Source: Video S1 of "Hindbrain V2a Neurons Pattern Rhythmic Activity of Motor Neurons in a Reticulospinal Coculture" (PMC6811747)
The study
The authors sort two excitatory neuron types, mouse stem-cell-derived HB9+ spinal motor neurons and mouse embryonic Chx10+ hindbrain neurons, grow them alone or together on a layer of cortical astrocytes, and compare their activity using electrodes, patch clamp and calcium imaging.

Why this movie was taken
It is the glia-only control, an astrocyte culture without added neurons. Primary cortical glia came from Swiss Webster mouse pups (P1-4). Cells were loaded with a rhodamine-based calcium dye (called Rhodamine3 or Rhod-3 AM), which is brighter when calcium rises; it is shown in grey, single panel. No drug or stimulus is mentioned. The caption gives playback of 1-130 s of a 130 s recording; with 200 frames this would be about 0.65 s per frame if evenly spaced. No scale bar or clock is printed. The caption says each pixel's minimum was subtracted, but steady bright features remain in the first and last frames, so this processing is uncertain here.

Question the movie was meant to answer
Does calcium signal change over time in astrocytes cultured without neurons, and if so, where and how?

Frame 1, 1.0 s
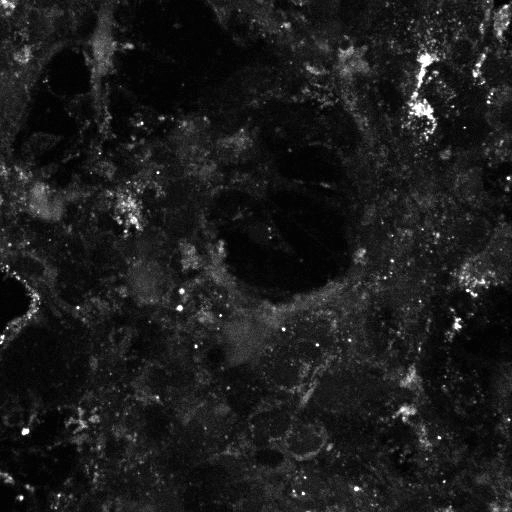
This is a sheet of cultured cortical astrocytes, flat cells that normally join through connexin gap junctions and keep resting cytosolic calcium low by pumping it out or into the ER. In astrocytes generally, transmitters or ATP act on G-protein-coupled receptors to make IP3, which opens ER calcium channels; calcium entry across the plasma membrane adds to this, and IP3 diffusion or released ATP can recruit neighbours over seconds. With no neurons added and no stimulus mentioned, the recording asks whether the glia generate such signals themselves, a baseline needed before calcium events in the neuron co-cultures can be credited to neurons.

At this moment most of the sheet looks close to rest: the cells carry dim, diffuse Rhod-3 signal, with a few somewhat brighter bodies and a broad band of cytoplasm bordering a large dark area. That area may be a gap or very weakly loaded cells, since faint thin processes cross it. The intensely bright granular clusters and round dots are probably dye trapped in organelles (positively charged rhodamine dyes often enter mitochondria), or debris, rather than high cytosolic calcium. One frame cannot separate raised calcium from heavier dye loading or thicker cytoplasm; only a change over time within the same cell can.

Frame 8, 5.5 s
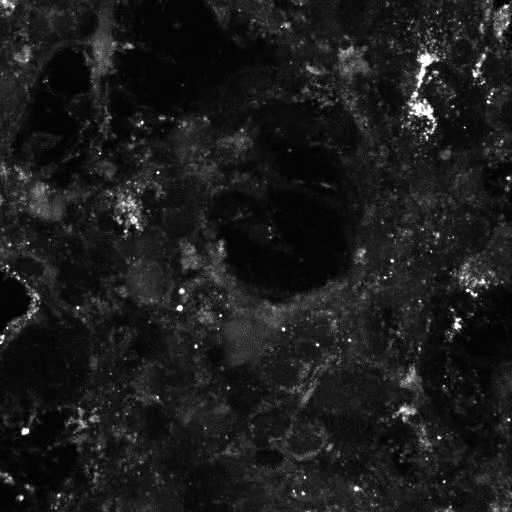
Astrocyte cytoplasm bordering the dark area is probably clearing local calcium rises that were already under way when recording began, while most of the sheet stays near rest. The lower right rim and a narrow strip on the lower left rim peak near 2.9 s, each about 25% above their resting level, and lose most of that by 5.5 s. SERCA uptake into the ER and export across the plasma membrane could do this within seconds. A larger territory above and to the left of the dark area keeps a raised signal throughout, so these regions are not clearing together. A dim territory beside the star-shaped bright body also brightens for about a second near 1.6 s.

The rest of the sheet loses only about 2% of its light, so bleaching cannot explain the rim's fall, and the nearby granular clusters change very little, which suits trapped dye.

The thin, weakly loaded cell inside the dark area keeps its faint signal, which shows that this area is not simply an empty gap. No change passes visibly from one astrocyte to another.

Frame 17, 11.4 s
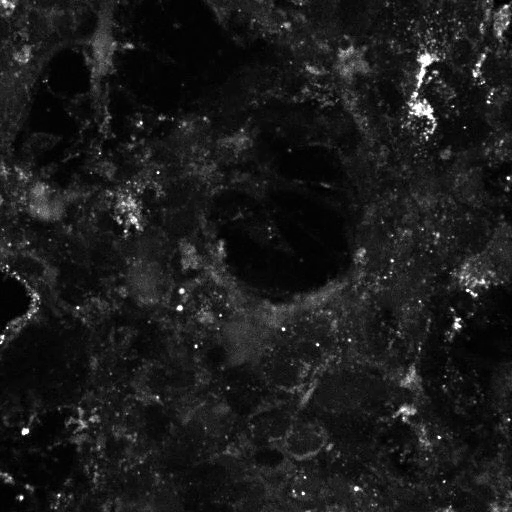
Different parts of the sheet probably raise and clear calcium at different moments, each within a few seconds. The strip on the lower left rim of the dark area brightens by about 20% at 7.5 s and is back at baseline by about 9.4 s, the second such event at that site. Astrocytes elsewhere show local calcium events of this kind even at rest, without nearby synaptic activity (PMC8533159). The territory above and to the left of the dark area, raised since the start, falls by about a fifth between 8.8 and 11.4 s, a pace that fits pump clearance far better than bleaching.

New activity appears as the interval ends. The lower right rim begins to rise at 10.7 s and is clearly brighter at 11.4 s, the dim territory beside the star-shaped body brightens near 10.7 s, and a small spot within the rounded soma near the left edge lights up at 11.4 s. These sites are far apart, with nothing visible passing between them.

The thin cell within the dark area dims by about 13% between 7.5 and 8.8 s. That could be calcium clearance, but its signal is so weak that video compression could contribute.

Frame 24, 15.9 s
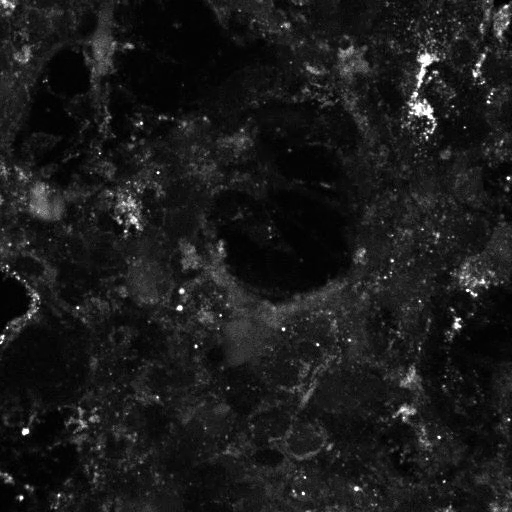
Several astrocyte regions now probably raise calcium within the same few seconds, in the most active period so far. A faint territory between the rounded soma near the left edge and the granular cluster starts to brighten at 11.4 s, peaks at 12.0 s at 50–60% above rest, and is mostly gone by 15.3 s. A steep rise and slower decay fit regenerative ER release or a burst of calcium entry, followed by pumping.

The rounded soma seems linked to its extension. A spot in the soma is bright at 11.4–12.0 s, the extension lights along its length at 12.7 s and at its far end at 13.3 s, and the soma then brightens as a whole at 14.6 and 15.9 s. Calcium or IP3 spreading through one cell would give such an order, though a trigger shared by overlapping cells could too.

The lower right rim of the dark area is about 30% above rest at 12–13 s; the cytoplasm at the lower left corner of the rim follows at 14.6–15.3 s. A region at the right edge of the field is also raised, peaking near 13.3 s. The granules barely change, so neither focus nor light level shifted across the field.

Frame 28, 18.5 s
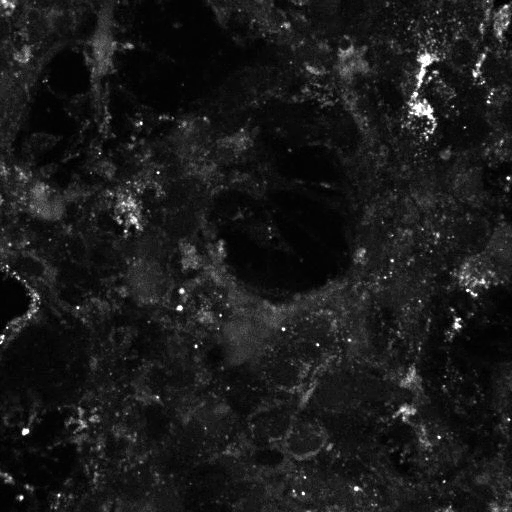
A local calcium rise probably travels within the cytoplasm along the lower left rim of the dark area. The lower left corner of the rim is bright at 15.3 s, the signal then extends upward, and the narrow strip above peaks at 17.2 s at about 40% above rest before returning to baseline by 18.5 s. This is a resolved progression along continuous cytoplasm. IP3 diffusing from one ER release site to the next, or calcium triggering further release, would move at this pace. The lower right rim was bright a few seconds earlier and has almost recovered, so the event may have begun there, but the middle of the rim brightens too little to follow a front across it.

The rounded soma near the left edge is clearing its own rise, losing about a fifth of its signal between 15.9 and 18.5 s, as SERCA and plasma-membrane pumps would achieve. Its extension changes little, having peaked earlier. The territory above and to the left of the dark area starts a fresh rise by 18.5 s.

The rim and the soma are separated by quiet cells, so their timing need not be coupled.

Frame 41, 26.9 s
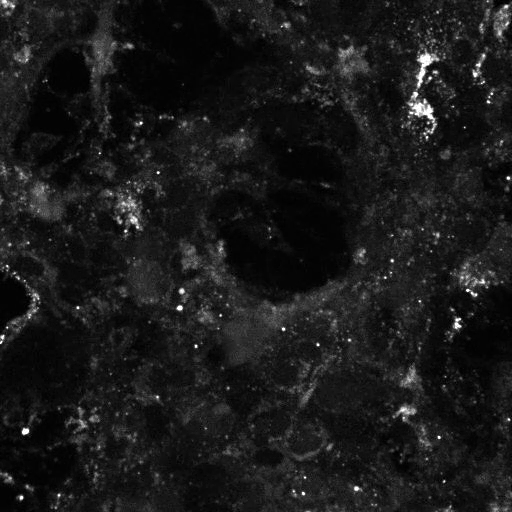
Two separate territories probably fire brief calcium rises while the rim of the dark area recovers. The territory above and to the left of the dark area peaks at 19.2–19.8 s, about 28% above rest, and is back near baseline by 21.7 s. The dim territory beside the star-shaped bright body brightens at 19.8 s and again at 25.0 s, each time for a second or two. Such short, repeated rises in one place resemble the microdomain events described in astrocyte processes, which other work links to calcium entry through TRPA1 channels or release from mitochondria as well as from the ER (PMC8533159); the movie does not show which source acts here.

The rounded soma near the left edge makes a small bump at 21.7–22.4 s and then settles lower, and a spot at the far end of its extension brightens at 25.0 s. Cytoplasm at the lower left corner of the rim stays slightly raised until about 24 s, so calcium there clears more slowly than in the strip above.

Beneath these events, the whole sheet dims slowly and smoothly, granules included, which fits mild bleaching rather than calcium loss.

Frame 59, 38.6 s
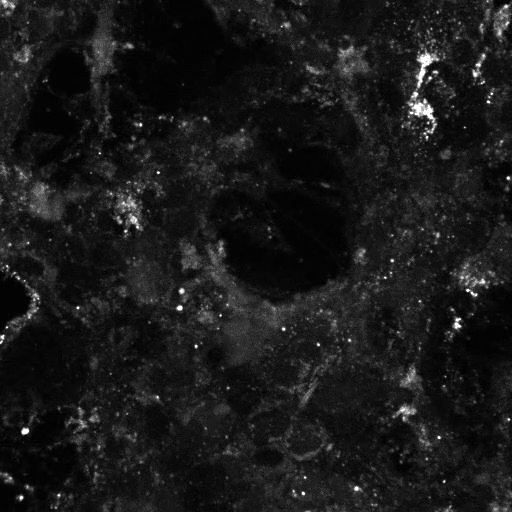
The dim territory beside the star-shaped bright body now fires its strongest calcium rise so far. It begins at 30.8 s, fills an irregular, process-like outline by 31.5 s at well over 50% above rest, and is nearly gone by 32.8 s. So steep an onset across a whole territory suggests regenerative release or a brief burst of calcium entry, with pumps restoring baseline in about a second. It is the third or fourth clear event at this site, so something there is repeatedly primed, perhaps a store refilling between releases.

Cytoplasm along the rim of the dark area is active too. The lower right rim brightens at 32.1 s, first near its two ends, and its middle peaks at 33.4 s. The lower left strip follows at 34.1–35.4 s, then fades by 36.7 s, and the corner below it rises from 37.3 s as the strip brightens again at 38.6 s. The granular patch beside the strip stays steady. The middle of the rim stays dark, so a right-to-left handover is possible but not seen.

The rounded soma near the left edge and the faint rounded cell between it and the rim show no clear transient.

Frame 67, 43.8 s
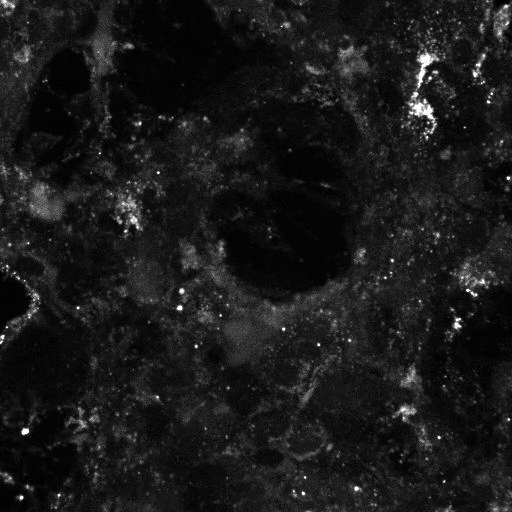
Cytoplasm at the lower left corner of the dark area's rim completes a calcium rise while the rounded soma near the left edge starts one. The corner keeps climbing after the strip above it has faded, peaks at 39.9 s about 45% above rest, and is close to baseline by 43.8 s. The strip lost its signal in about a second but the corner takes about four, so calcium may be released for longer there, or cleared more slowly from broader cytoplasm.

The rounded soma rises in steps from 39.9 s and is clearly raised by 43.8 s, about 25 s after its first transient ended. Its build-up is slower than the strip's, with frame-to-frame flicker on top, which would fit repeated small releases summing faster than pumps remove them. Its extension follows only weakly. The dim territory beside the star-shaped body flashes again around 40.5 s, and the lower right rim makes a small rise near 43 s.

The granules stay steady and the faint rounded cell between soma and rim stays quiet, so nothing seen links the two main sites.

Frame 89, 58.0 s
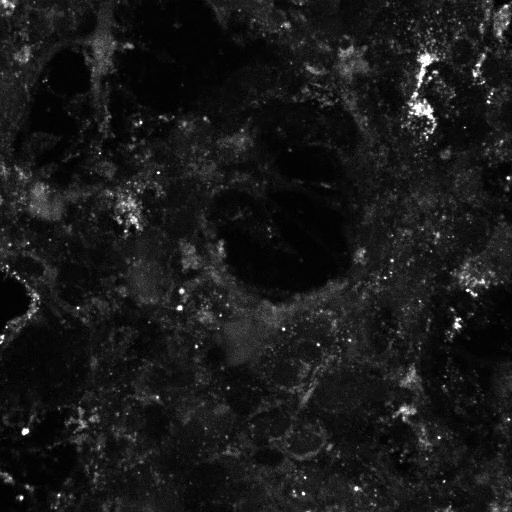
Several parts of the sheet probably raise calcium in turn, without a shared rhythm. The territory above and to the left of the dark area brightens from a small central spot at 43.8 s and spreads outward to fill an irregular outline by 46.4 s, about a third above rest, then decays over roughly 10 s. That expansion fits calcium or IP3 spreading from a first release site within one cell.

At the lower left rim, the corner brightens at 47.7 s and the strip above it joins at 48.3–49.0 s, together about 50% above rest, before both fade by about 51 s. The corner leads here, as it did at 15–17 s, which supports local spread between the two. The dim territory beside the star-shaped body flashes at 49.0 and 56.7 s. The lower right rim makes a small rise at 55.5–56.7 s that starts at its upper end and moves inward.

The rounded soma near the left edge stays raised, peaking near 47.7 s and pulsing again at 51.6–54.8 s, then falls to baseline at about 58 s. Its long plateau suggests repeated release rather than one slowly cleared rise. The granules and the faint rounded cell stay steady.

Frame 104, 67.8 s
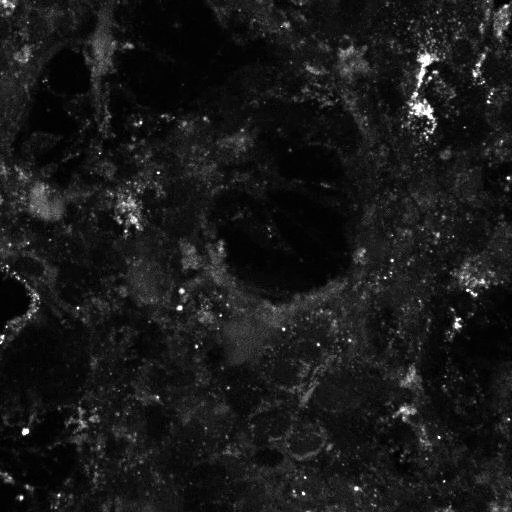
Cytoplasm around almost the whole lower rim of the dark area probably raises calcium together, before the rounded soma near the left edge starts its next transient. The lower left strip, the corner below it and the lower right rim all climb between 62.6 and 63.9 s, by roughly 15–30%, in the widest rim event so far. The left side fades by about 65.8 s and the right side a second or so later, with a weaker second rise on both sides near 67–68 s. Rising together favours a shared trigger, such as ATP released nearby, or spread too fast for one frame every 0.65 s; the middle of the rim still brightens very little, so a front cannot be traced across it.

The dim territory beside the star-shaped body flashes at 63.9 s, and the faint territory below the soma's extension is raised at about 62–66 s.

The soma jumps between 65.8 and 66.5 s and is strongly raised at 67.8 s. This onset takes about one frame, much faster than its previous slow climb, and looks more like a regenerative release than a drift. Its extension is not yet involved, and the granules stay steady.

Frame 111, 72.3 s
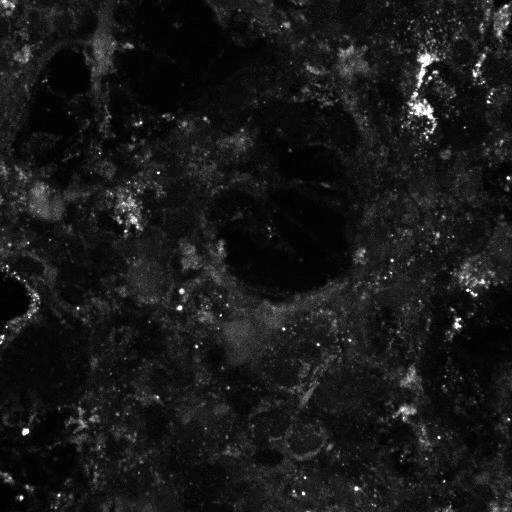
The rounded soma near the left edge probably passes part of its calcium rise into its extension, then clears it. The soma is still strongly bright at 67.8–68.4 s; the near part of the extension lights at 69.1 s and the signal runs along it at 69.7 s, while the soma is already fading. By 71.7 s both are close to baseline. A soma-first order fits calcium or IP3 diffusing into the process, with SERCA and plasma-membrane pumps ending the rise within about 5 s. Around 11–16 s the extension brightened before the soma's main rise, so the process can apparently be engaged in either order.

Cytoplasm along the lower right rim of the dark area makes a weaker rise at 68.4–71.0 s, soon after the last rim-wide event, and the lower left strip settles. The faint rounded cell between soma and rim stays quiet, so this overlap in time is not evidence of coupling. The dim territory beside the star-shaped body brightens weakly at about 72 s.

The granules hold steady and the bright area follows the cell's own outline rather than shifting at its edges, which makes focus or movement an unlikely cause.

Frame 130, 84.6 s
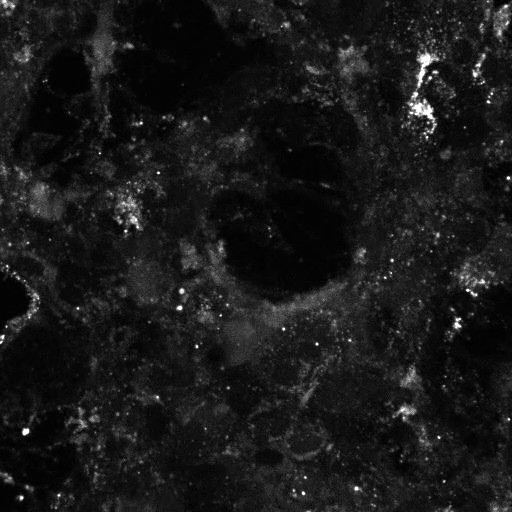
Cytoplasm along the lower right rim of the dark area fires one of its strongest calcium rises, after about 8 s in which the sheet was comparatively quiet. The rise begins near the rim's upper right end at 82.0 s, extends toward the middle over the next second, dips briefly at 84.0 s and fills the whole band by 84.6 s, about 40% above rest. That inward spread, with a dip before a second surge, would fit release recruiting neighbouring ER sites more than once. The rounded body just below does not rise with it and the granules hold steady.

The lower left strip is mildly raised from 74 to 79 s, then peaks at 81.4–82.0 s, just as the right side starts, and brightens again at 84.6 s. The two sides are therefore active at nearly the same time, as they were at 63–64 s, although the cytoplasm between them stays dim. A common trigger or hidden spread is possible.

The rounded soma near the left edge is at its quietest, and the dim territory beside the star-shaped body brightens only weakly near 78.8 s.

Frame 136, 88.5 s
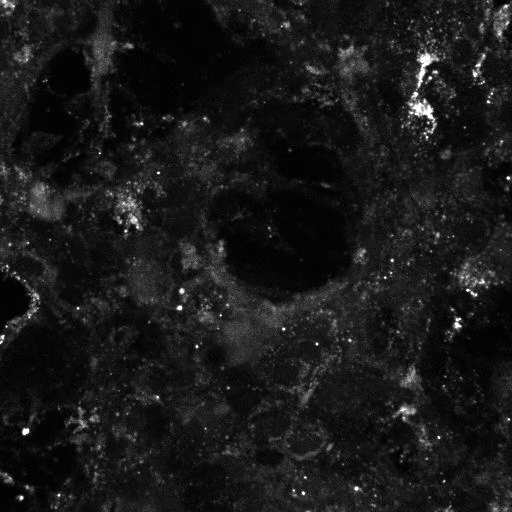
Cytoplasm along the lower right rim of the dark area switches off its calcium rise abruptly. The band stays near its peak through 86.6 s and is back at baseline by 87.9 s, so the rise lasts about 6 s from its start near 82 s. A plateau with a quick fall suggests that release or entry continued for several seconds and then stopped, letting SERCA and plasma-membrane pumps clear the thin cytoplasm in about a second.

The lower left rim is active at the same time. Its strip is bright from 84.6 to 87.2 s, and from 85.9 s the signal extends down toward the corner, which is the brighter part by 88.5 s. This spread runs opposite to the one at 15–17 s, so either end can apparently start an event.

The dim territory beside the star-shaped body flashes at 87.2 s. The rounded soma near the left edge and its extension both begin to rise at 87.9–88.5 s, and the extension's far end is bright from 86.6 s, which would fit spread from the process toward the soma. The rounded body below the rim does not follow the band's fall and the granules are steady, so field-wide loss of light is excluded.

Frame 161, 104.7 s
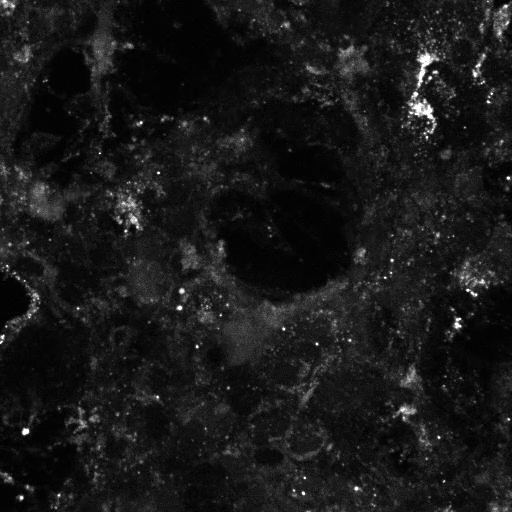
The lower rim of the dark area makes further calcium rises on both sides, while the rounded soma near the left edge stays mildly raised. At the lower left, the corner peaks at about 89–90 s and the signal moves slightly along the rim before fading by 93 s, completing the spread that began in the strip above. At the lower right, a new rise starts at the band's upper end at 98.2–98.9 s, crosses to its inner part by 100.8 s, and renews at about 102.8–104.1 s, reaching about 25% above rest. Repeated starts from the upper end suggest a favoured initiation site, perhaps a cluster of ER release channels or a point of calcium entry.

The soma is raised by only about 10%, with brief pulses near 89.8–91.8, 94.3, 98.2–98.9 and 104.1 s. It does not clear fully between them, so weak, repeated release seems to be balancing its pumps. The far end of its extension brightens at about 91 s.

The dim territory beside the star-shaped body flashes at 102.1 s. Bleaching is now slow and smooth, and no front crosses the quiet cells between these sites.

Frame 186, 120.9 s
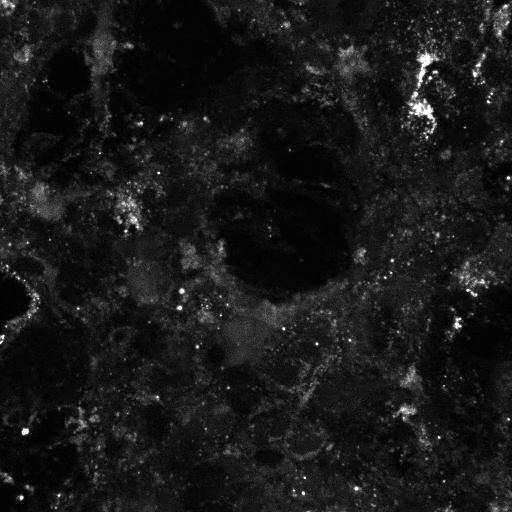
The lower left rim of the dark area shows another local spread of calcium, followed by a separate rise on the right. The strip lights at 106.7 s, and by 108.0–109.3 s the signal has moved down to the corner as the strip fades. This strip-to-corner direction repeats the one seen at 85–90 s. The two parts are probably one cell's continuous cytoplasm, or closely coupled cells, so that calcium or IP3 from one release site can trigger the next.

The lower right rim follows at 112.5–113.1 s, about 25% above rest, and is almost back to rest by 115 s. A brief second signal runs along its length at 117.7 s. About 3 s separate the left event from the right one and the middle of the rim stays dark, so nothing seen joins them.

The dim territory beside the star-shaped body flashes at 109.3 s and brightens again at 116–118 s, so this site keeps recurring at irregular intervals of several seconds. The rounded soma near the left edge pulses weakly at about 114 and 116–118 s, then settles toward rest by 120.9 s. The intervals between its events vary too widely for a fixed rhythm.

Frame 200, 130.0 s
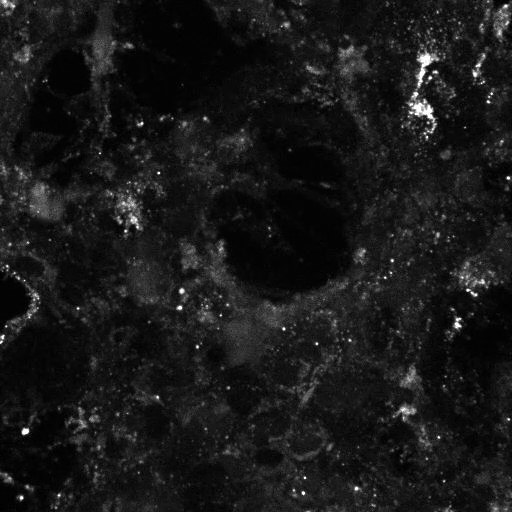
Cytoplasm along the lower rim of the dark area shows another ordered sequence of calcium rises. The strip at the lower left starts at 121.6 s and is bright at 122.2 s, the corner below peaks at 122.9 s as the strip fades, and the lower right rim peaks at 124.2 s. Strip-to-corner spread is resolved and has now recurred, so calcium or IP3 moving through this cytoplasm is well supported. The step from corner to right rim is seen only as an order in time, because the middle barely brightens. All three are weaker by 126 s, and the strip brightens again at about 129 s.

The far end of the extension beside the granular cluster is raised from about 122 to 126 s. The rounded soma near the left edge stays close to rest and then brightens in the last frame only, which is too short to interpret.

Over 130 s, then, these glia fire repeated local calcium rises without added neurons. The signals stay within small territories and stretches of rim, spread at most through one territory or its immediate neighbour, and never become a sheet-wide wave. The granules change only by slow, smooth dimming.

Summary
Cultured astrocytes hold cytosolic calcium low with SERCA and plasma-membrane pumps; ER release, calcium entry and mitochondrial release can raise it locally, even at rest (PMC8533159). Here, without added neurons or a stated stimulus, small parts of the sheet fired repeatedly for 130 s while most of it stayed near rest. The lower right rim of the dark area rose about nine times, by 15–40%, most strongly from about 82 to 87 s. The lower left rim, a strip and the corner below it, rose about as often, by up to 50%. Calcium spread between strip and corner in about 1–3 s, upward near 15–17 and 48 s and downward near 86–90, 107–109 and 122 s. The rounded soma near the left edge rose by about 20–27% around 12–16, 40–57 and 66–70 s, and more weakly from about 88 to 119 s; its second-last strong rise was a plateau, and its last ran out into its extension. A dim territory beside the star-shaped bright body flashed about 17 times, for a second or two each. A territory above and left of the dark area rose near 19 and 46 s, and a faint one near the left edge rose by 50–60% at 12 s. Overall light fell smoothly by about 12%, probably bleaching.

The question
Yes: Rhod-3 signal changes over time without added neurons, as brief, local, repeated rises. Sites brightening by more than 15% cover only about 6% of the loaded area, with a typical duration of 2–3 s. Brief rises outnumber brief dips about 62 to 2, granules beside the active sites hold nearly steady, and the bright areas fill irregular cell-like outlines. Noise, bleaching, whole-field focus drift and sideways movement do not explain this, so calcium is the likely cause. Some activity spreads within a territory, a rim segment or a process, but no wave crosses the sheet and overall light shows no steps. In the study's Chx10+ neuron movie, by contrast, the whole field repeatedly jumps by more than half within a second or two. The movie has no calcium-insensitive dye or cell-type marker, so local thickness changes and a few contaminating cells cannot be excluded.

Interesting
First, the lower left rim passes signals between strip and corner in both directions, so either end can start an event. I am confident of the order, less so of the cause: IP3 or calcium diffusing within one cell, or between coupled cells. Membrane labelling, faster imaging, IP3-receptor block and gap-junction block would separate these. Left and right rim events are not reliably linked; their order varies and their timing does not match better than chance.

Second, the dim territory beside the star-shaped body fires short, steep rises at irregular intervals of several seconds. I am confident of the recurrence. Its source could be TRPA1-type entry, mitochondrial release or ER release; removing external calcium, then emptying the ER, would tell.

Third, the rounded soma and its extension share events, extension before the soma's main rise near 13 s and soma first near 69 s. This suggests one cell in which either compartment can lead, but overlapping cells could look the same. A dye filling that single cell would test it.

